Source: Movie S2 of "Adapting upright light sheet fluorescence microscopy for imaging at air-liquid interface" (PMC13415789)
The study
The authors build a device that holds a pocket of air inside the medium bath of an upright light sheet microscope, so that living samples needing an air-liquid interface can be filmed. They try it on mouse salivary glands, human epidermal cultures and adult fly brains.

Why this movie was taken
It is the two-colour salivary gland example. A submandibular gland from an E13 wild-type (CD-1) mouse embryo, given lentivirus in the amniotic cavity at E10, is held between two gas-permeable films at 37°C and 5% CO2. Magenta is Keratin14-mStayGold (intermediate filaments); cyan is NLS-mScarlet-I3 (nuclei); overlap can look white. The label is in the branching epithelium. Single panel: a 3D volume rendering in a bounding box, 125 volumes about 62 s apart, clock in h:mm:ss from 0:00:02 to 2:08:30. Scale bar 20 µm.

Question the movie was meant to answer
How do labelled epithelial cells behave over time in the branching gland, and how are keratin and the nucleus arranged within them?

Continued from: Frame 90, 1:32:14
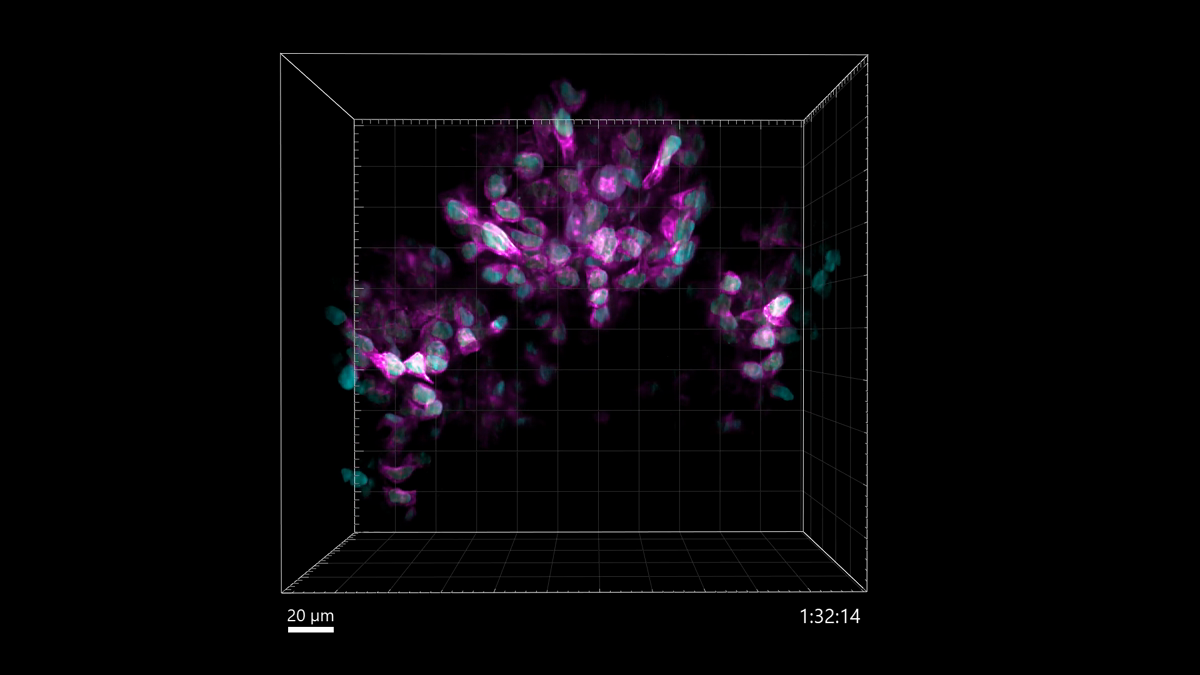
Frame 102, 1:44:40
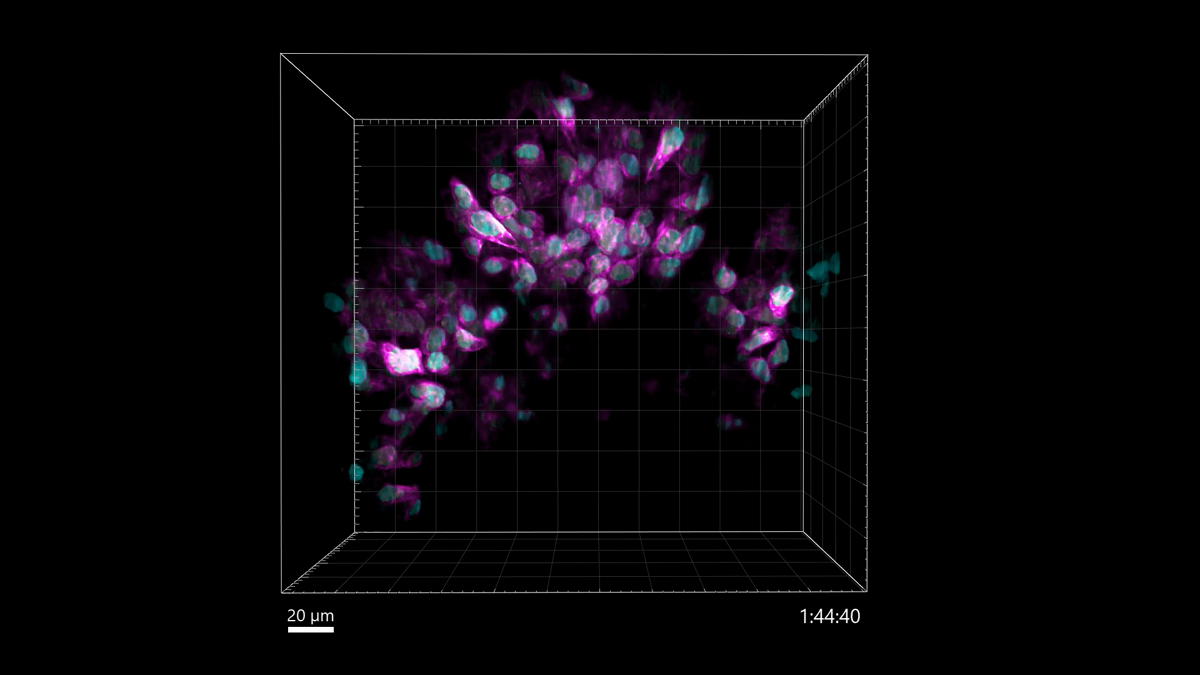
Two bud cells are passing through mitosis, and their keratin goes from a caged network to a compact cluster and then toward a diffuse pool, as in the first dividing cell. In the upper round cell the central mass, about 8 µm across, looks ring-like at 1:34, becomes block-shaped by 1:38, then disperses between 1:40 and 1:42, leaving a large dome filled with both markers. The deeper cell follows later: its spots become a hollow oval by 1:34, which widens and breaks into lumps after 1:42 but is still visible at 1:44. Because neither mass splits in two, keratin aggregates dissolving, probably through mitotic phosphorylation, are likelier than signal on chromosomes. The ring could be keratin around the chromosomes or spindle. Neither cell has visibly cleaved; the first dividing cell likewise lost its mass only minutes before splitting.

Migration continues: the stalked cell shifts about 7 µm outward, roughly half of it shared with the bud, while the bright upper cell slows. A bright lateral cell stretches a long, thin keratin tail behind it. In the flanking bud, the two bright cells close together into one angular outline by 1:38, suggesting tight apposition or overlap; fusion cannot be inferred.

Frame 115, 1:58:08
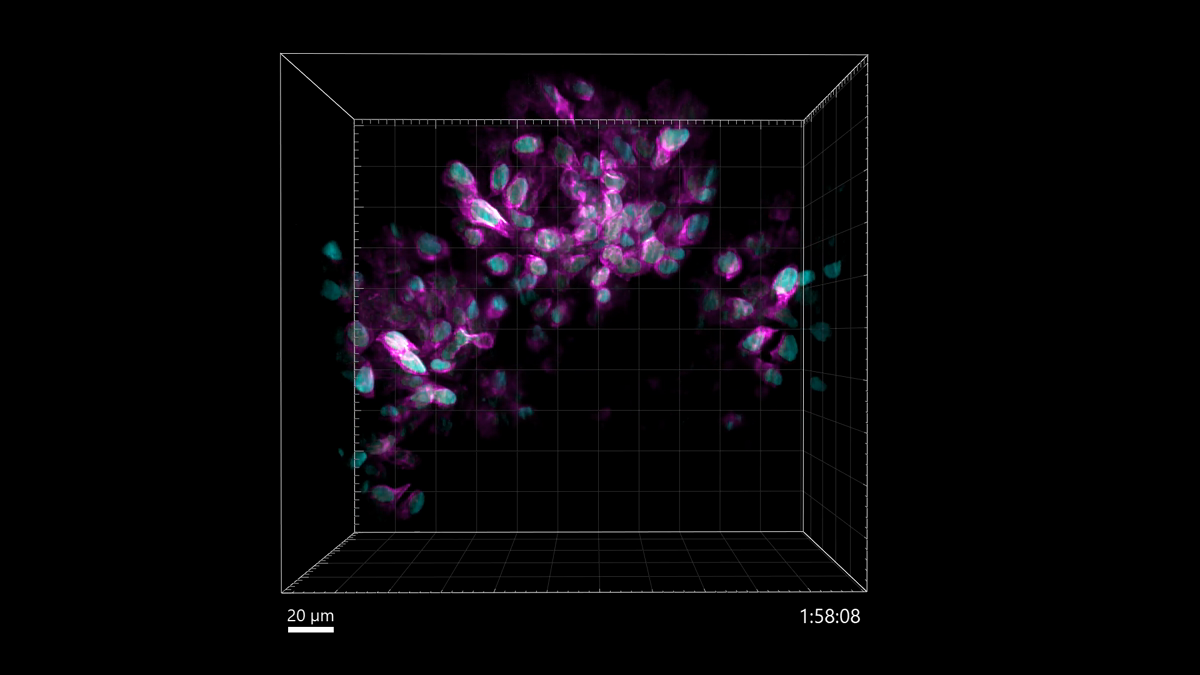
Both bud cells that had gone diffuse now leave mitosis and rebuild their keratin networks. The upper round cell acts first: keratin brightens within its dome from about 1:46, a constriction makes it two-lobed by 1:49–1:51, and by 1:53–1:55 two keratin-edged bodies lie about 10 µm apart in its place. They can be followed continuously from the dome, so this is a division, some 26 minutes after its envelope broke down. The deeper cell is still diffuse at 1:52, then breaks up into keratin-edged bodies by 1:56–1:58. Division fits it too, with dephosphorylated keratin probably reassembling as envelopes reform, but crowding prevents daughter pairing there.

In the flanking bud, the bright angular outline becomes a spindle by 1:52 and resolves into two intact nuclei end to end, so fusion is unlikely and sliding apart fits. A nearby cell draws its short point into a thin keratin neck ending in a hollow, keratin-rimmed bulb. By 1:57–1:58 its bright nucleus starts to push a narrow tip into the neck, so the bulb is probably that cell's own protrusion.

The stalked cell advances another 5–6 µm outward, but the bright upper cell has stopped and its long tail is shortening, so migration ends in some cells while others continue.

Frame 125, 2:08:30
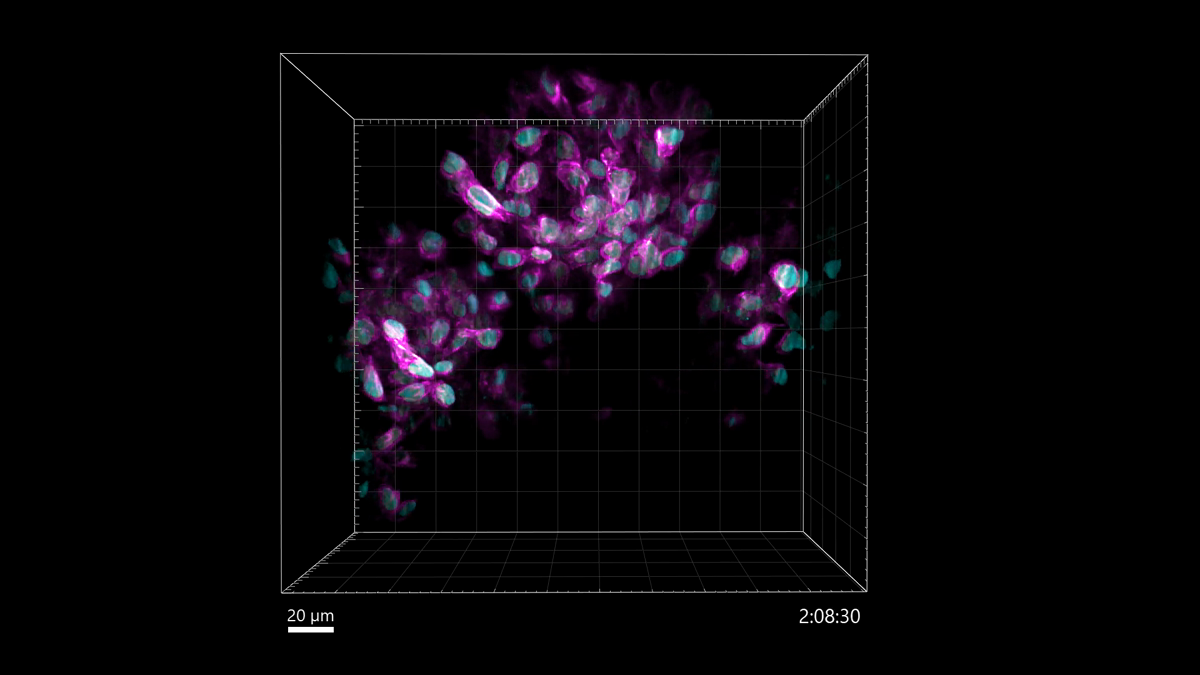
A cell in the flanking bud pushes its nucleus through its own keratin-filled neck. The compact nucleus at the neck's base, about 7 µm across, sends its front through the neck and into the near side of the bulb by 2:00–2:01. It stretches into a dumbbell about 19 µm long at 2:03, then gathers into a round nucleus inside the bulb by 2:06, leaving keratin in the empty neck. The nuclear label stays continuous and intact throughout, so this is one nucleus advancing about 11 µm through a constriction, and not a second nucleus arriving from another depth. The cell probably extended and anchored the process first; actomyosin forces may then drive the nucleus in. In stretched epithelia, tightening keratin can itself squeeze a nucleus out of its cage (PMC13558057), another possible contribution. A dim elongated nucleus behind the neck belongs to a neighbour and stays behind.

Beside it, the two bright nuclei separate from about 13 to 20 µm, with keratin strands stretched between them. Both stay intact, so sliding apart, perhaps under desmosomal tethering, fits better than division.

In the main bud, the stalked cell moves about 3–4 µm outward while the bright upper cell stays put with its tail drawn in. Two cells along the inner edge flatten end to end. I see no clear new division or cleft.

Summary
The bud epithelium behaves as a fluid collective: cells exchange places while the buds keep their general form. At 0:00 most labelled cells appear to be in interphase, each nucleus wrapped in a keratin 14 cage. From 0:11 to 0:56 cells lengthen, squeeze past neighbours, build tapered keratin tails and draw them in again, probably through actomyosin contraction acting against adhesions. Division accompanies this movement. In one cell the nuclear reporter disperses at 0:57–0:59, the cell pinches in two at about 1:18–1:20, and two nuclei re-form by 1:26–1:32. A second disperses its reporter at 1:23–1:24 and becomes two keratin-edged bodies by 1:53–1:55. A third follows from 1:28–1:30, breaking into smaller bodies by 1:58. In all three, the cage is replaced by a compact keratin mass that dissolves before the network returns. In a flanking bud, a nucleus squeezes through a keratin-filled neck at 1:57–2:06.

Part of the outward movement is shared. The labelled nuclei of the main bud shift together by about 25 µm over two hours, those of the two flanking buds by about 20 and 13 µm, from tissue growth, bending or specimen drift. Individual migration exceeds this: from 0:33 the stalked cell travels about 44 µm while the bud moves 19, and the bright upper cell travels about 34 µm by 1:32 while the bud moves 10, then stops. I saw no clear new cleft.

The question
The movie answers it partly. Arrangement is clear: in interphase, keratin encloses the nucleus and often gathers on one side as a tail (0:00:02, 0:33:11), and both deform together (1:07:22, 2:08:30). Behaviour is fairly clear for bright cells, which rearrange, extend and retract. Two divisions are well supported (0:57–1:32 and 1:23–1:55); a third is probable, because its daughters could not be paired in the crowd (1:28–1:58). The movie does not show chromosomes, what drives movement, whether keratin causes or follows shape change, or how these events build branches. Uneven labelling, overlap in depth, an unmarked basement membrane and shared displacement limit tracking.

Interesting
1. Keratin follows the same sequence in three mitotic cells: cage, spots, a compact mass (about 8 µm across in the second cell), dispersal shortly before cleavage, then return (0:57–1:26, 1:23–1:55, 1:28–1:58). In the first pair it returns first where the daughters touch. In other cells vimentin either cages the spindle or disassembles (PMC6744490); this keratin may do each in turn. I am fairly sure of the sequence, less of its mechanism. Test: add chromosome and spindle markers, compare endogenous keratin, and use phospho-site mutants.

2. One upper cell drew inward and rounded at about 1:20, shortly before its reporter dispersed. In earlier work on these glands, surface cells move inward to divide and later return. This may be such a case, but confidence is low with one cell and no membrane marker. Test: label the basement membrane, correct for drift and track many divisions.

3. Nuclei pass through tight, keratin-filled necks. At 1:57–2:06 one stretches from about 7 to 19 µm, then rounds up again in the bulb beyond; earlier, a rod-shaped nucleus pulls free at 0:48 and its neighbour apparently follows along the neck at 1:00–1:13. I am confident of the first passage, moderately of the others. One keratin thread also recoiled after 0:50, so such processes may tether cells. Test: sparse membrane and desmosome labels, laser cutting of threads, and myosin inhibition or keratin loss.

